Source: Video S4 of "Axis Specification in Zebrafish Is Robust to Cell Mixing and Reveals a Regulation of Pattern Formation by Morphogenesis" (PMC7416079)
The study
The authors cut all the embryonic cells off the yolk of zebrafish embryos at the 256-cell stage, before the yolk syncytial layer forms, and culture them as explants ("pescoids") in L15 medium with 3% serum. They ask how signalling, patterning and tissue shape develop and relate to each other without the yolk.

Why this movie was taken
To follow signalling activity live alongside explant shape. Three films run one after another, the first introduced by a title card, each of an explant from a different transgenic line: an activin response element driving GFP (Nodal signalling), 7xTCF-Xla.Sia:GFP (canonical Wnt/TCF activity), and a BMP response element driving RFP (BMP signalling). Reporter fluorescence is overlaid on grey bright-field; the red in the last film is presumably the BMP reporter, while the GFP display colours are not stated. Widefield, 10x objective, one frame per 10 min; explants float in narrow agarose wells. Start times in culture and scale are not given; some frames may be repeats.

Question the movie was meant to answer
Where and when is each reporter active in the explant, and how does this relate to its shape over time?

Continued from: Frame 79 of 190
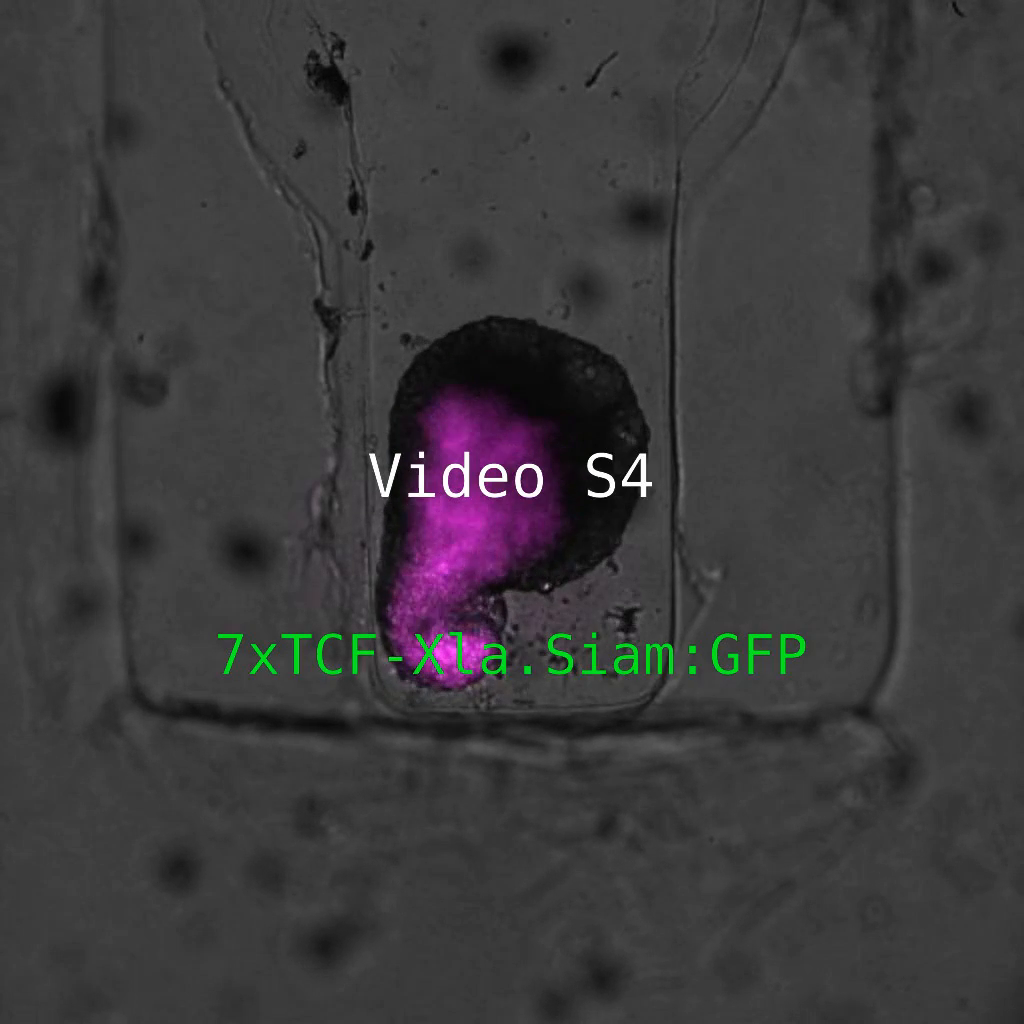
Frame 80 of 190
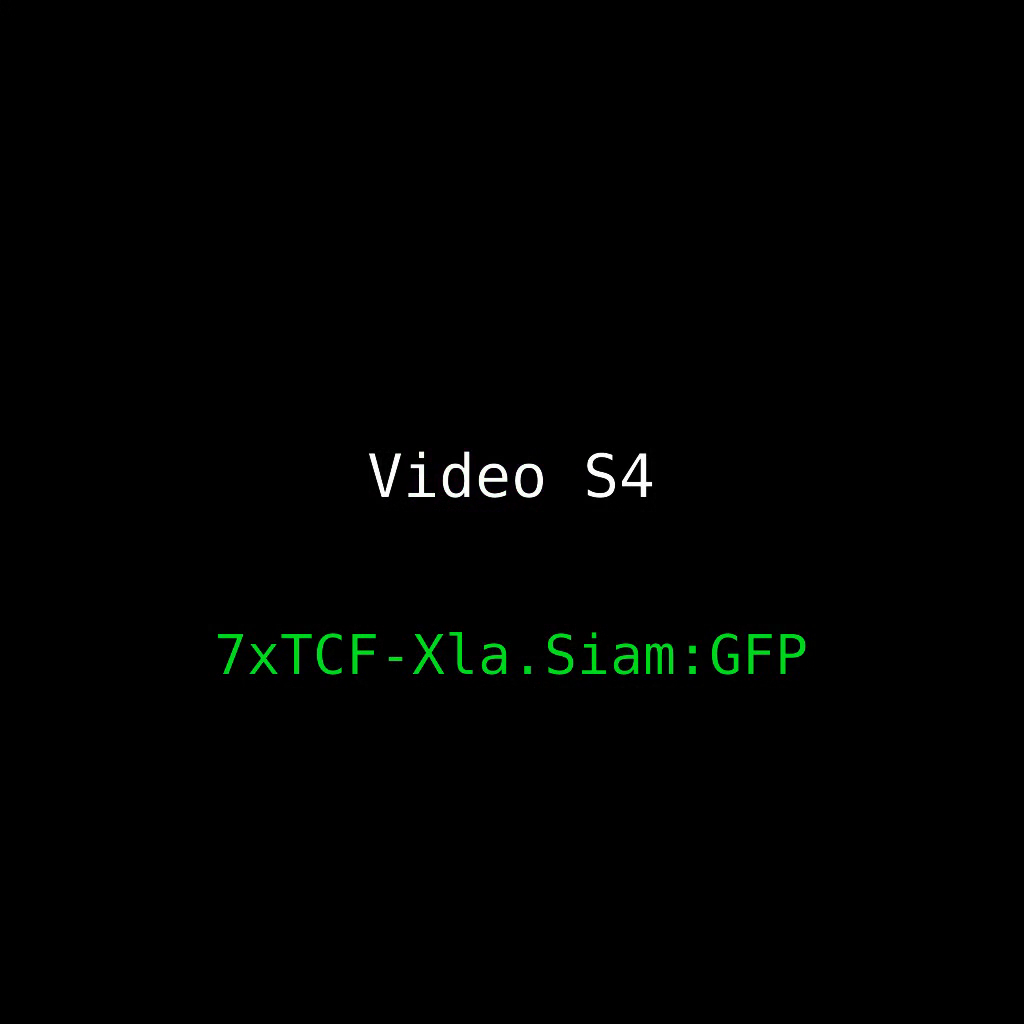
The system under study now changes to canonical Wnt signalling in a different explant. No tissue is visible on this title card, so the loss of the Nodal-response domain is only the end of the first film, which left that domain polarised and brightest at the outgrowth tip.

In this line, Wnt stabilises β-catenin, which binds TCF at seven sites ahead of a siamois minimal promoter and drives GFP, again with a lag. In intact embryos, β-catenin acts twice: maternally, to start the dorsal organizer and ndr1 expression, and later downstream of marginal Wnt8a, to promote ventral and posterior fates. One-sided GFP alone would therefore not identify its source; timing matters, and early maternal activity could be missed.

The question is whether TCF activity is also one-sided and marks the future outgrowth. Since start times are not given, its onset cannot be aligned directly with the Nodal film and must be compared through shape.

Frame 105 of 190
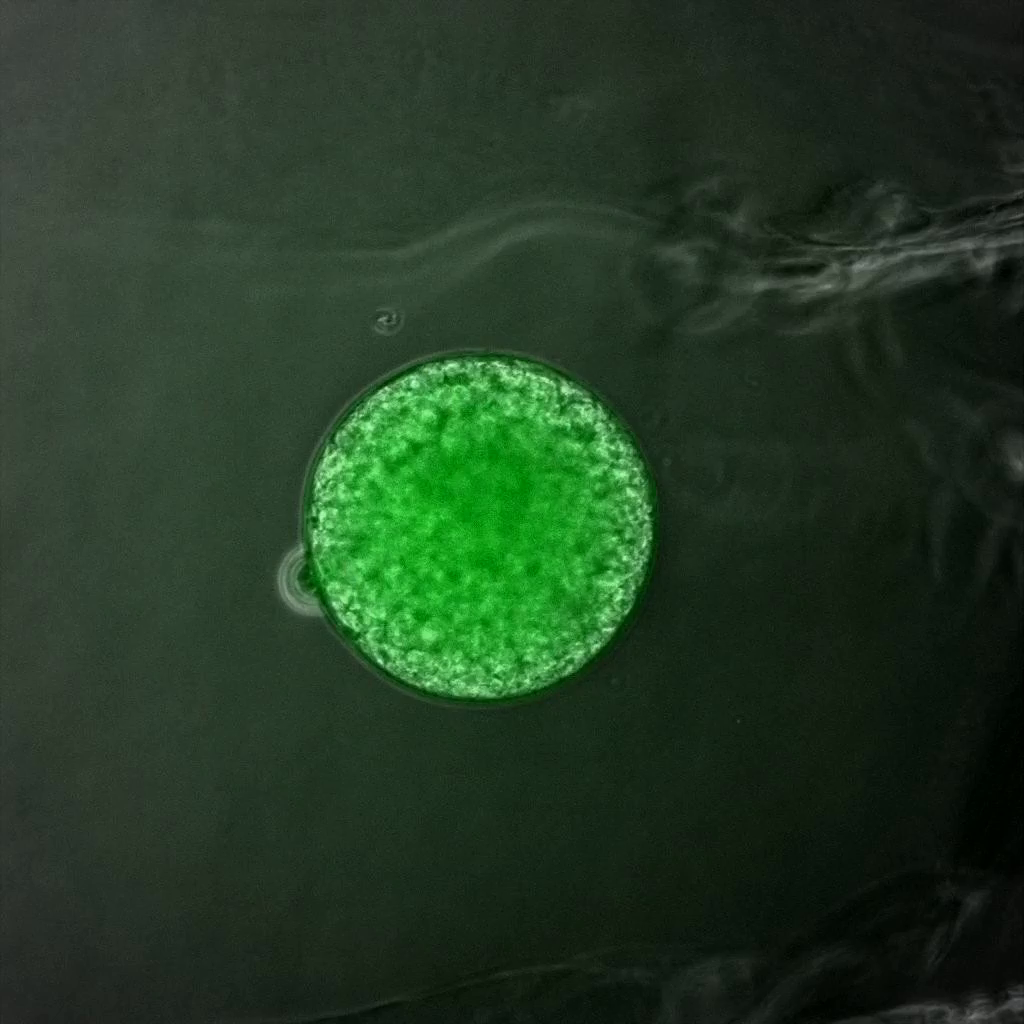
This Wnt-reporter explant is a sealed, unpolarised sphere, yet 7xTCF GFP signal already fills it, unlike the Nodal reporter, which was undetectable at its round stage. The signal is diffuse and strongest over the middle with no one-sided domain, much as expected if similarly bright cells are stacked most deeply there in widefield, so a Wnt-active core cannot be inferred.

Cells could carry uniform signal because β-catenin is broadly active, or because they inherited GFP made in the oocyte by a transgenic mother. Yolk autofluorescence or a high display gain could add to it, as even the cell-free medium glows faintly. Local changes later will therefore say more than this level.

The fine grain shows that cleavage has already made many small blastomeres, and the smooth rim fits a continuous surface layer, probably enveloping layer, under tension. The clear bulge on one flank may be a bleb or shed cell; it is not an outgrowth.

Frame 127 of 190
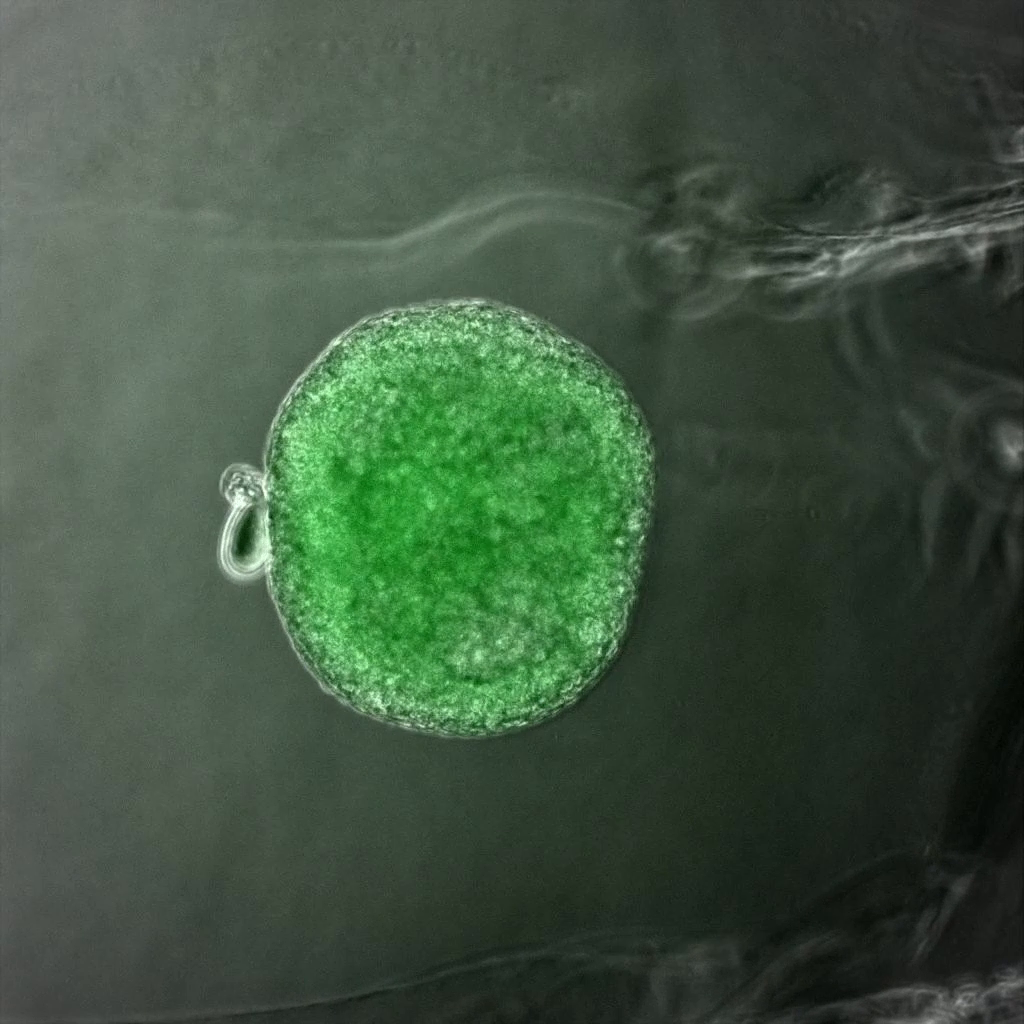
The Wnt-reporter explant is leaving its resting sphere and starting to deform, but 7xTCF GFP still shows no convincing one-sided domain. The tissue stays round to about frame 116; its outline is then subtly uneven by frame 120, clearly flattened on one side by 123, and by 127 its profile is about 30% larger in area and slightly elongated. Cleavage adds no volume, so the growing profile probably reflects flattening or fluid collecting between cells. Loosening of deep-cell contacts, as during doming in embryos, could make either easier.

GFP per unit area falls by about a quarter from frame 105 while the whole explant's GFP stays within about 10%. The cells are thus spreading out a nearly fixed stock, with no net sign of new Wnt-driven GFP. A stable pool inherited from the egg would behave this way; balanced synthesis and loss could too.

A thin, bumpy rim now stands apart from the deep cells, fitting an enveloping layer stretched around them. The core becomes more mottled and a paler patch appears near the lower flank, perhaps thinner or fluid-filled tissue. Shape change thus precedes any visible TCF asymmetry here. The flank bulge lasts or re-forms as a larger blister beside granular material, making an ordinary bleb, which retracts within minutes, less likely.

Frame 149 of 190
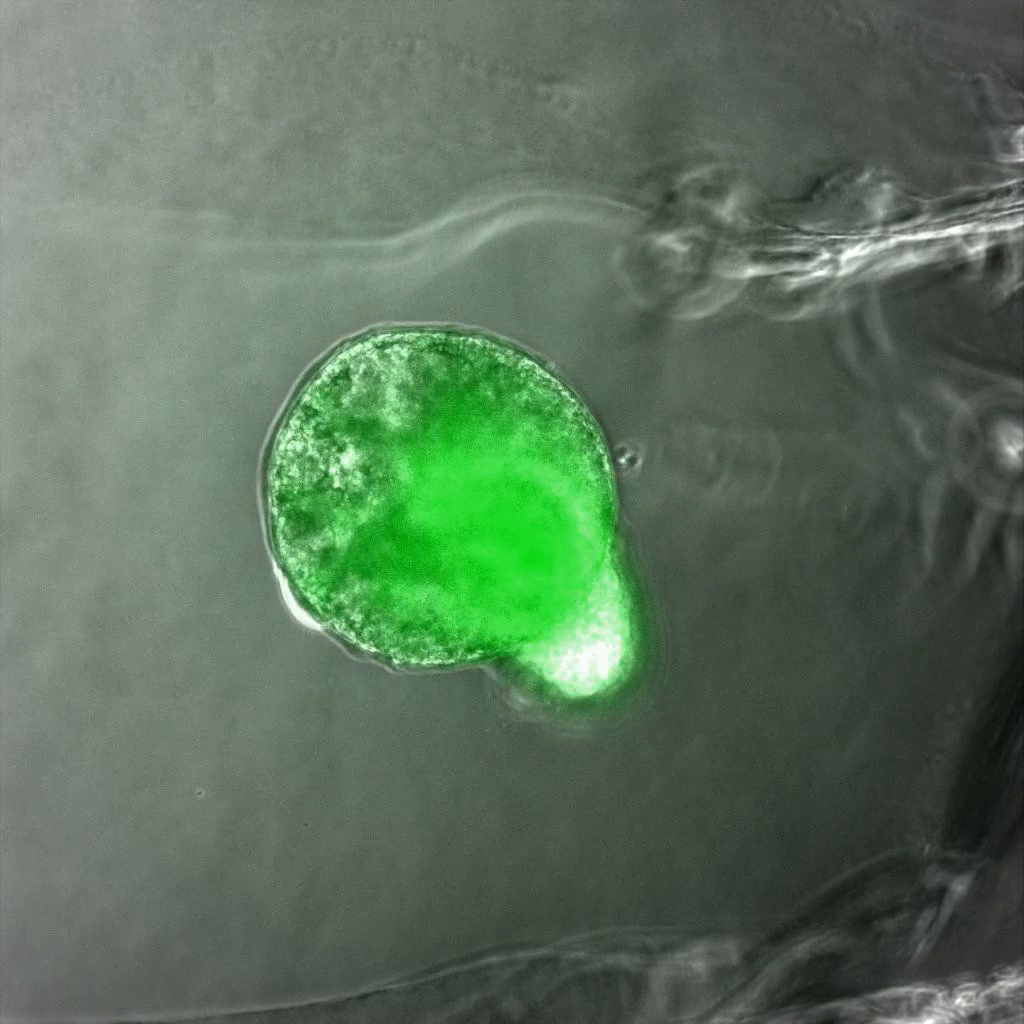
The Wnt-reporter explant has now polarised: 7xTCF GFP concentrates on one side, and that side pushes out a lobe. From about frame 131 an off-centre core darkens, probably as cells pack together. The GFP balance tips toward this side from about 135; by 138-142 GFP is clearly brighter in and around the core, and by 145 the strong signal reaches one flank. A small nub breaks the outline there at 146, roughly 110 minutes after the first imbalance, and grows into a clear lobe by 149.

Two things build the asymmetry. The body's profile shrinks by about a fifth between 127 and 144, which packs labelled cells more deeply. In addition, the whole explant's GFP, flat until about 137, rises by about a quarter by 149 while the opposite side does not fade. This suggests new GFP from zygotic Wnt, plausibly Wnt8a as at the embryonic margin, although less loss of light in thinner tissue could add to it.

The opposite half becomes mottled beneath the smooth surface layer, probably as fluid gathers between its cells; comparable explants form a fluid-filled cavity, typically opposite the extension (PMC7190352). The earlier enlargement reversed before the lobe appeared, so it was not the start of elongation. Visible TCF asymmetry precedes the sustained outgrowth, which does not prove that it causes it.

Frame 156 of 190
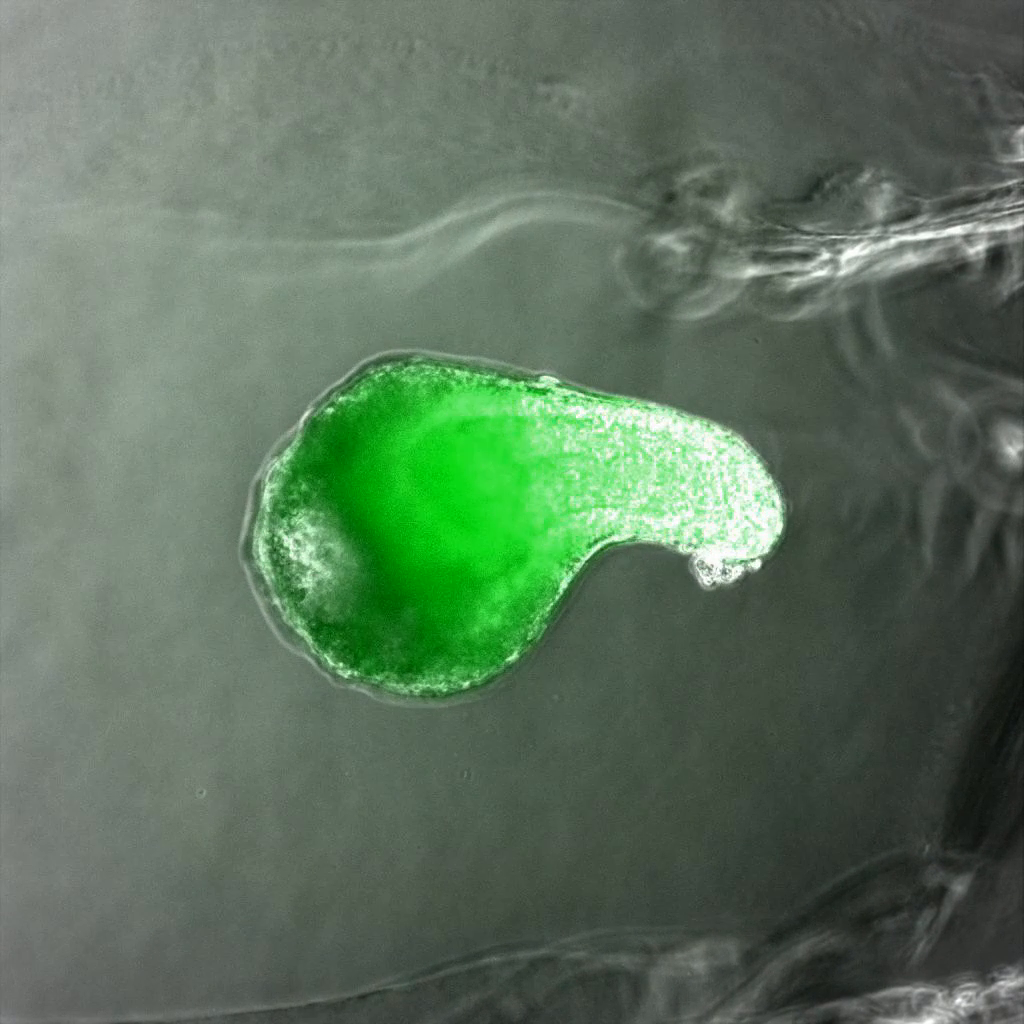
The Wnt-reporter explant is turning its lobe into a true axis, with a round body at one end and a thick, blunt extension at the other. The lobe lengthens steadily to frame 151, then in the single step to 152 appears much longer and points a new way, while the well stays put. Tissue cannot elongate that fast, so the explant most likely rolled and exposed length that had been foreshortened; the lobe was therefore already longer than it looked before. From 153 to 156 the explant lengthens by only about 4%.

7xTCF GFP remains polarised, strong from the body's core into the lobe's base and weak at the opposite pole, where a pale patch lies beneath a loosely fitting surface layer, in the position of the fluid cavity known from similar explants (PMC7190352). Where the bright lobe can be read, its GFP is roughly a quarter to two-fifths of the core's. The lobe is about two-fifths as wide as the body, so its thinness could explain most of that, and its cells may be labelled nearly as strongly as the core.

Convergent extension probably shapes the lobe; in other explants Nodal drives it largely through PCP (PMC7250581), but intercalation is not resolved here. Rounded cells clinging near its tip are probably being shed.

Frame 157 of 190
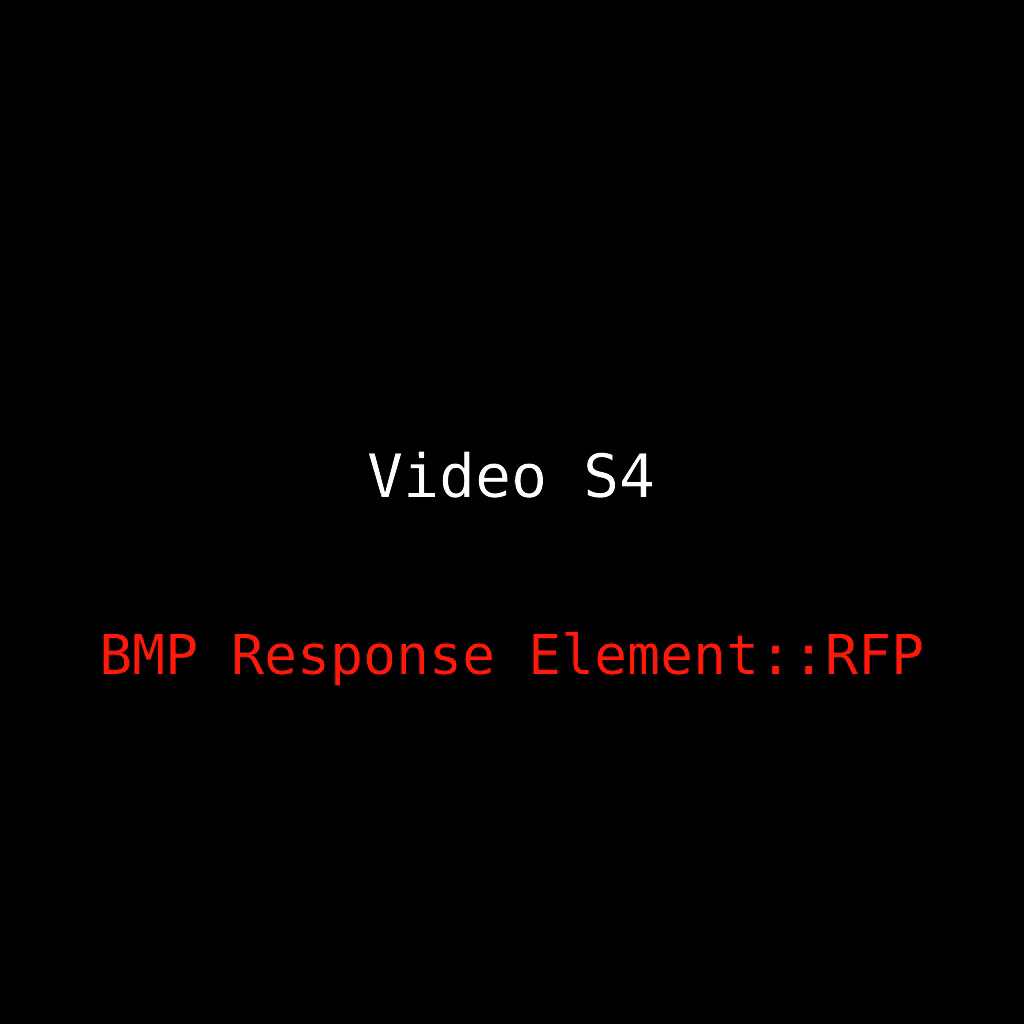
The system under study now changes to BMP signalling in a third explant. No tissue is visible on this title card, so the Wnt film simply ends with 7xTCF GFP still polarised from the body's core into the lobe.

In this line, BMP ligands activate receptors that phosphorylate Smad1/5, which acts with Smad4 on the BMP response element to drive RFP. RFP often matures more slowly than GFP, so its onset may trail signalling further. In intact embryos, Bmp2b/7 heterodimers signal most strongly ventrally, while organizer antagonists such as Chordin block them dorsally.

If the explant's cells build a similar opposition without yolk, BMP output should be strongest away from the Nodal-responsive outgrowth; overlap would suggest a ventral or posterior, tail-like character there. Because each reporter is filmed in a separate explant, such a comparison must be made through shape.

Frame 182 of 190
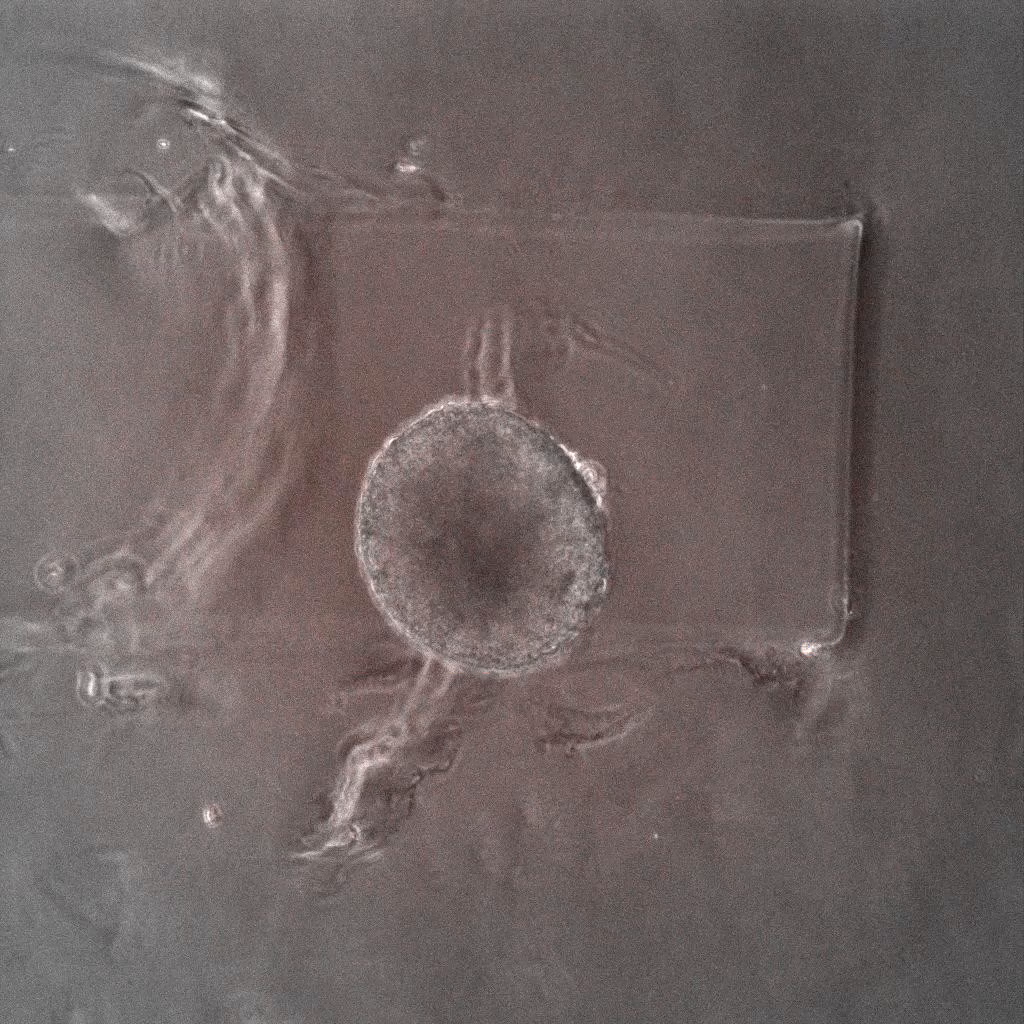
The BMP-reporter explant has sealed into a compact, slightly oval body with no outgrowth, and it shows no BMP-response domain yet. The faint RFP-channel tint lies across the surrounding medium at least as strongly as over the tissue, so it is probably background at high display gain rather than Smad1/5 output. BMP signalling could still be under way: in embryos *bmp2b* and *bmp7* activity builds up after zygotic genome activation, and RFP needs time to accumulate and mature.

Fine-grained tissue shows that cleavage has produced many small blastomeres, and the mostly smooth rim fits a surface layer under tension. The core is dark, probably because tissue is thickest or most tightly packed there, while the periphery transmits more light. A few clear, rounded cells on one flank may be swelling or being shed. By shape, this explant matches the round stage at which Nodal reporter was also undetectable, so any BMP polarity cannot yet be placed relative to the axis.

